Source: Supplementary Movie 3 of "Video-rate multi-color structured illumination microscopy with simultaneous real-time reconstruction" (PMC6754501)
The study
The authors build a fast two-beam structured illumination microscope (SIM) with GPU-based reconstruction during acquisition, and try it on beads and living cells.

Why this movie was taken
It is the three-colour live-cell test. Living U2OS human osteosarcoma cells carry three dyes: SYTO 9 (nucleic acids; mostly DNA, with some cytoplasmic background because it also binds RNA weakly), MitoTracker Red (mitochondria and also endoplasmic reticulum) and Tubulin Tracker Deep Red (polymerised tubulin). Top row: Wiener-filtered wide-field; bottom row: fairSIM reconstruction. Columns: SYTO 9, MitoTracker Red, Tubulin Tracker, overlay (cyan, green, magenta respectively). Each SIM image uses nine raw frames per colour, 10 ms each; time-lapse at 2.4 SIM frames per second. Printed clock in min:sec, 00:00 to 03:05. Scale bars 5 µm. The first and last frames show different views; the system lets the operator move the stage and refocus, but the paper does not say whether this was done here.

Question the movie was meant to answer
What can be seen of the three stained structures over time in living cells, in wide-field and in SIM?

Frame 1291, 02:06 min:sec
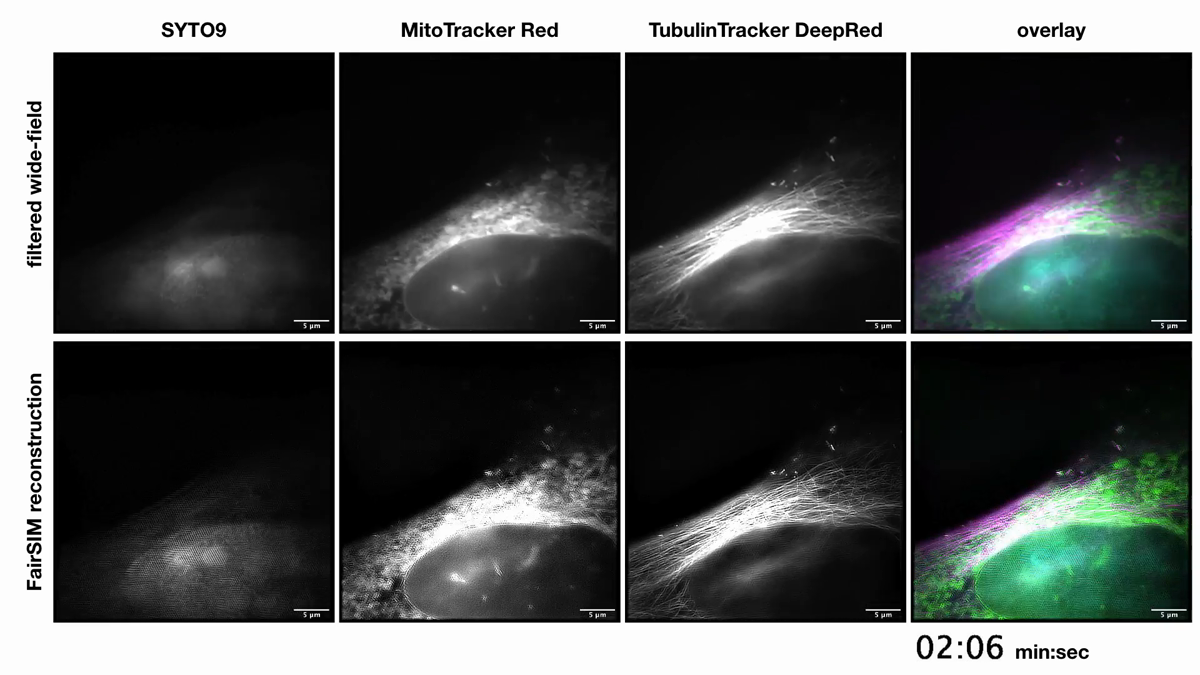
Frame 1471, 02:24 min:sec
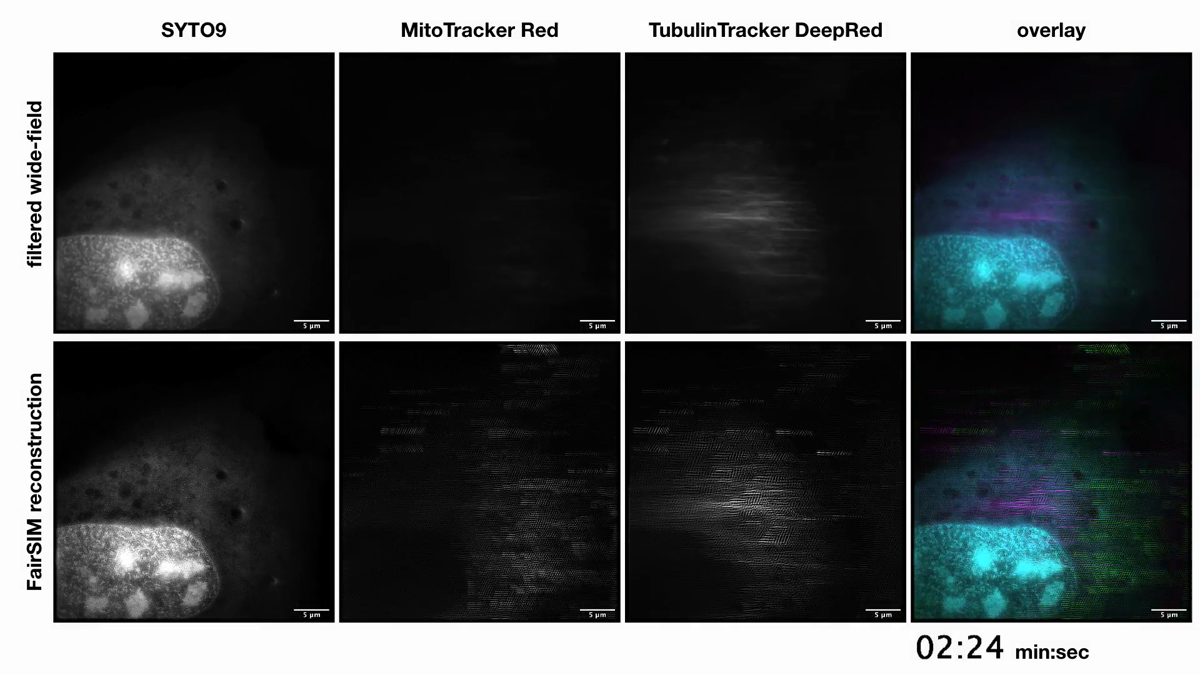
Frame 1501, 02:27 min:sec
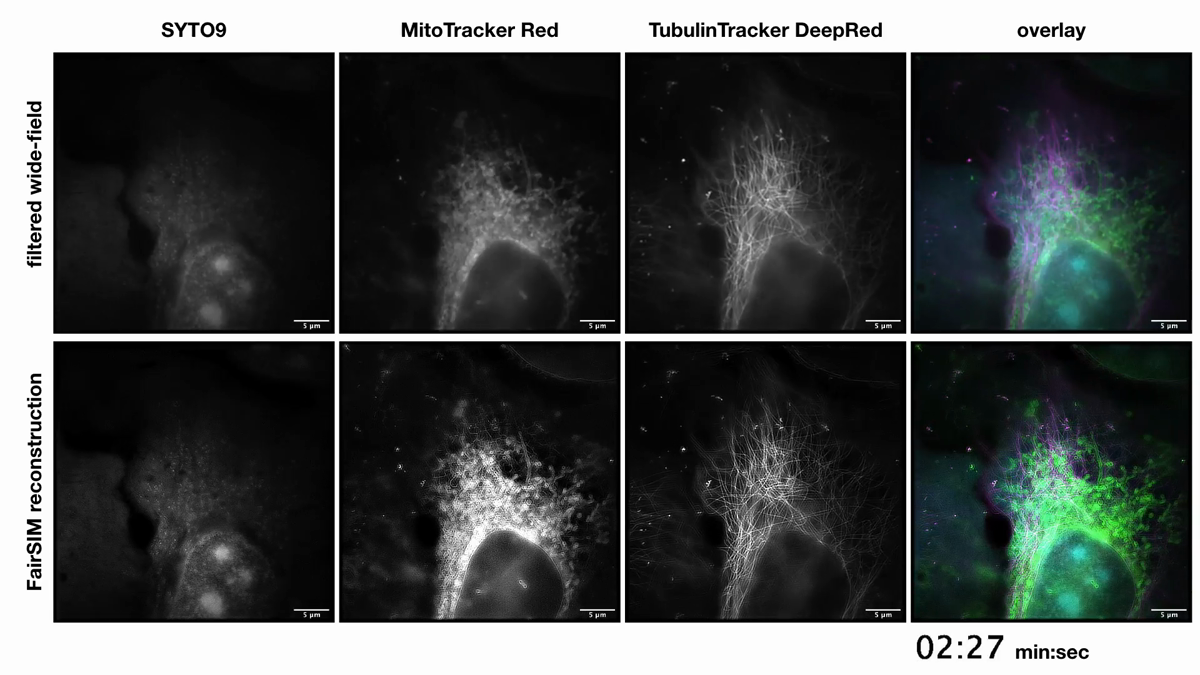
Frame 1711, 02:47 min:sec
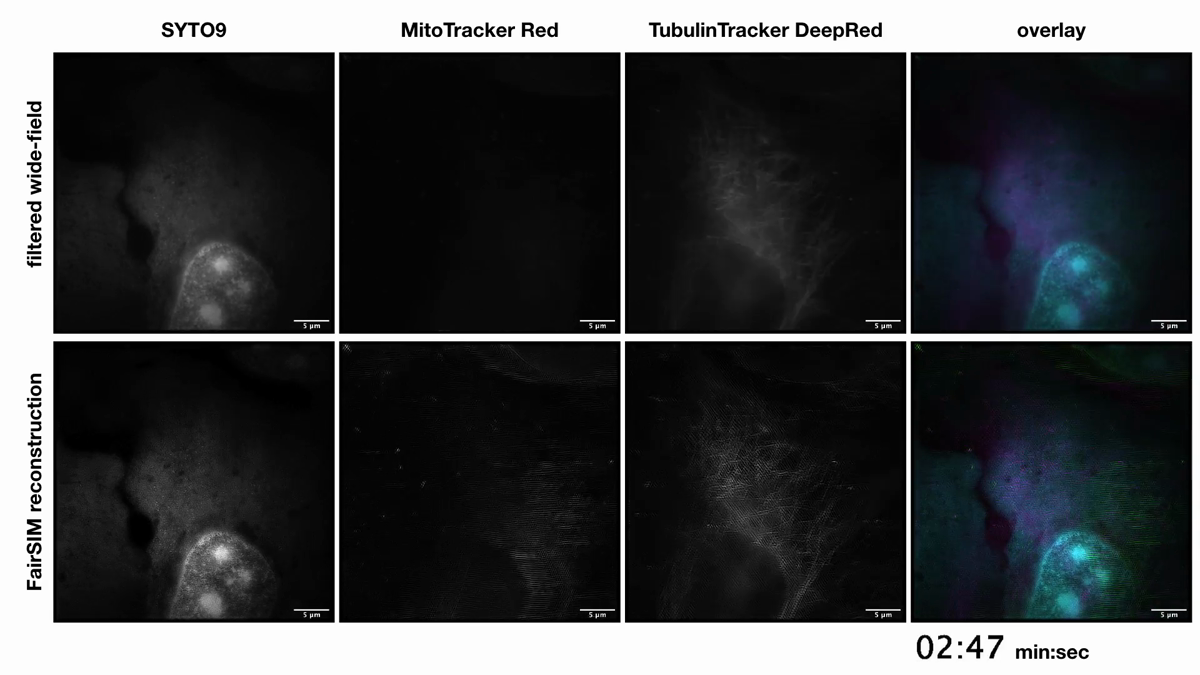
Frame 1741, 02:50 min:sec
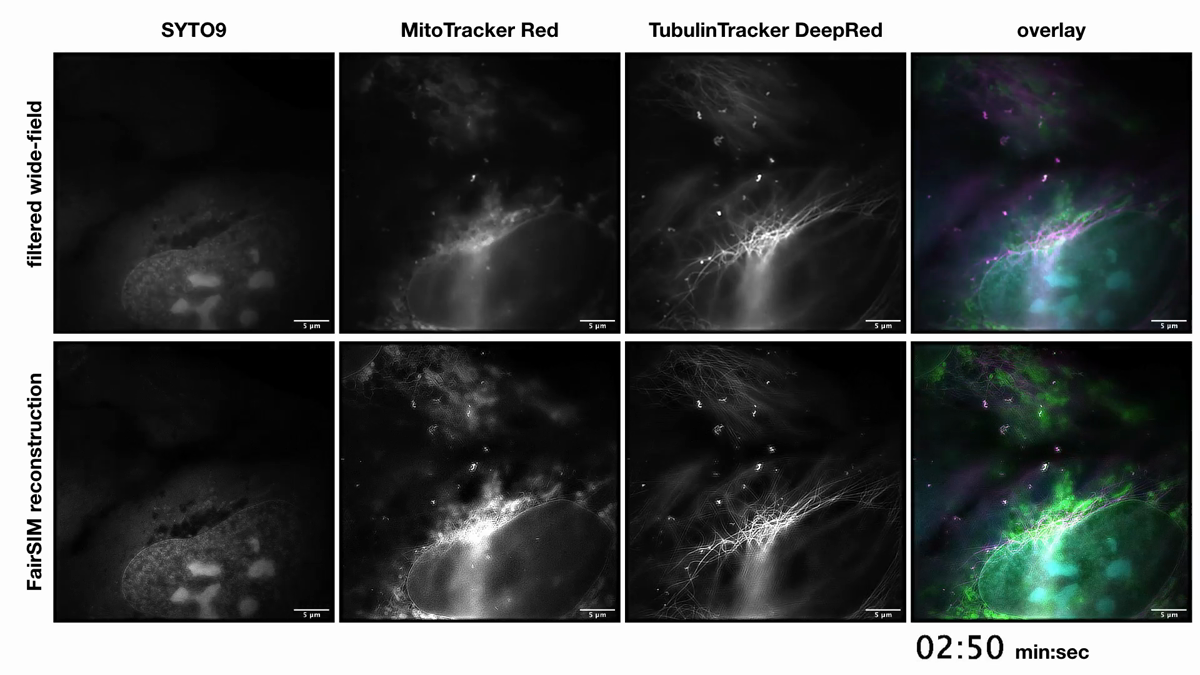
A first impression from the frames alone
SYTO 9 staining rises in a fresh cell while SYTO 9 grains overlapping mitochondria vanish; the pre-exposed neighbour does not brighten. Seen: nuclear SYTO 9 gains about 25% and cytoplasm about 15% within some ten seconds. Cytoplasmic grains that partly coincide with MitoTracker turn into smooth haze, and the neighbour in the same view loses a few per cent, so a global increase in excitation is unlikely. Known: cationic dyes can accumulate in energised mitochondria and be lost on depolarisation. Inference: the light may depolarise mitochondria and free SYTO 9, making the nuclear stain an unintended reporter of phototoxicity. Relief of quenching as MitoTracker bleaches, light-driven uptake, or MitoTracker bleed-through into the SYTO 9 channel for the grains are alternatives. The fresh cell at frames 1741-1856 has dark cytoplasmic gaps at its mitochondria-rich flank instead of grains, so the mechanism may not be general.

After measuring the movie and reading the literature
DNA dye shifts toward one nucleus under light
In one freshly lit cell, green DNA-dye specks lying partly on mitochondria faded over about ten seconds while the cytoplasm and then the nucleus grew brighter, which may mean that the imaging light made mitochondria leak dye, though this was not tested.

What is not tested comes first: mitochondrial potential was not measured, SYTO 9 was never imaged alone, and no view offers a pre-lit control nucleus. The cause therefore cannot be told from this movie.

What is seen is real in one cell. From frame 1501 the fresh nucleus gains 23-27% in SYTO 9 and cytoplasm peaks 11-24% up, while the neighbour's cytoplasm across the cleft loses about 5% and the gap and corner stay within 3%. The neighbour was imaged before the stage move, though its visible edge was only partly exposed. Summed fresh-cell signal rises 18%, so refocusing is not enough. SYTO grains fade: counts fall from about 75 to 25-40 and early-grain contrast by two thirds. A third to a half persist, so 'vanish' overstates it. Grains overlap mitochondria more than chance.

Order matters. Cytoplasmic SYTO rises as local MitoTracker falls (both half-times 2.7 s, rho 0.81); the nucleus reaches only a quarter of its gain when half the overlying MitoTracker is gone. A fading store, transient cytosol and late nuclear sink suggest redistribution (inference). Uneven light would also produce the correlation.

Bleed-through fails: at 6 s grain MitoTracker contrast is 18% of start, grain SYTO contrast 62%, and a saturated MitoTracker body fades sevenfold without SYTO change. Energy-transfer relief should be prompt and strongest at mitochondria; it is neither. Dequenching of SYTO 9, dye uptake and a non-mitochondrial store remain open.

Counts against generality: the full sequence is measured in 1 view of 8. Grain fading with a rise holds in 2 of 2 views tested (1501, 661). Nuclear rise clearly exceeds the dark background in 1 of 8; at 421, 561, 669 and 1749 nucleus and background rise alike, the first cell barely rises, and the bright nucleus at 1057 does not. Timing correlations elsewhere are 0.68, 0.47, 0.52 and -0.18. Later in the 1501 view image patterns decorrelate (tubulin 0.75 by 15 s). The other two movies lack SYTO 9.

The paper reports only bleaching; Fig. 6 shows the grains without comment. The nearest opened work is SYBR Gold, whose mitochondrial share depends on potential; light on CMXRos is known to cause potential loss, and a designed probe moves from mitochondria to nucleoli. What remains new is a SYTO 9 time course in one cell: a caution about reading nuclear SYTO brightness, and a testable idea. SYTO 9 alone, single lasers, and FCCP with a separate potential reporter would decide it.

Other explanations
1. In-place photochemistry: bleaching-driven dequenching of dense SYTO 9 plus bleaching of grain dye, about 20%. For: needs no leak, and a pre-lit cell would not brighten. Against: middle cytoplasm rises then falls while the nucleus keeps rising; the brightest nucleus (1057), where self-quenching should be strongest, does not rise. Not excluded.
2. Light-driven entry or uptake of dye, about 10%. For: total cell signal rises 18%. Against: cells were washed, and it does not explain grain fading. Not excluded.
3. Release from lysosomes, RNA granules or another store, about 10%. For: grain overlap with MitoTracker is 75-87% by sign of contrast and texture correlation is modest. Not excluded.
4. Drift, focus, 488 power or coding, about 6% at 1501. Against: flat gap and corner, falling neighbour, total-signal rise, tubulin pattern correlation 0.97 at 3.8 s and 0.93 at 7.6 s. For: that correlation falls to 0.75 by 15-19 s, and nuclear pattern to 0.94-0.97; nucleolar steps at 8-16 s look like coding; fixed-pixel grain contrast also falls if grains move (best-shift patch correlation 0.51 at 15 s). Elsewhere this rival is strong: power-like drop near frame 160 and refocusing at 381-421, background rising with the nucleus.
5. Loss of FRET to MitoTracker or of filtering, about 4%. Against: nuclear gain lags MitoTracker loss (0.24 at half loss); rise is lower where MitoTracker is densest (rho -0.50); grains dim.
6. MitoTracker bleed-through for the grains, under 3%. Against: at 6 s grain MitoTracker contrast is 18% of start, SYTO contrast 62%; slope across grains about zero; a saturated MitoTracker body falls 149 to 21 while SYTO there stays 20.9-22.7.

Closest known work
Nearest: PMC6143240 (opened, passages): SYBR Gold in live cells labels mitochondrial nucleoids by potential-driven accumulation; with FCCP its mitochondrial share falls and non-mitochondrial share rises; live SIM. Same: cationic green nucleic-acid dye with a potential-set balance. Differs: dye, uncoupler before staining, no light-driven release in passages read.
PMC9599583 (opened, passages): PQ probe migrates from mitochondria to nucleoli when CCCP lowers potential. Same redistribution idea; designed dye, chemical trigger, minutes.
PMC6009383 (opened, abstract only available): laser on CMXRos causes mitochondrial potential loss. Same sensitiser; no SYTO.
PMC8161535 (opened, passages): CMXRos kills HeLa cells under green light; no redistribution.
PMC8061408 (opened, one passage plus search abstract): light-driven mitochondria-to-nucleus iridium photosensitiser.
Abstract only: PMC10679866, PMC8533469.
Left as new: only the SYTO 9 time course under imaging light in the one fully measured cell (grain fading in two views), not found in the searches made; the mechanism would not be new.

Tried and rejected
Bleed-through as source of the grains: rejected. FRET or filtering relief as main cause: strongly disfavoured. Global excitation change in 1501-1709: rejected by gap, corner and neighbour. Pure focus change: rejected for the early rise, weaker after 11 s as patterns decorrelate. My own earlier wording of a general reporter: dropped, since automatic masks in 8 views give a clear background-beating nuclear rise in only one. Texture standard deviation as grain measure: weak at 1501 (-25%), 0.96 in the wider automatic mask, and rising x1.16 at 669 and 1749, against grain loss; replaced by fixed-threshold counts and grain-centred contrast, which carry some bias from selecting early grains and from grain movement. First cell (65-157): no timing relation (rho -0.18), with 3.7 px drift.

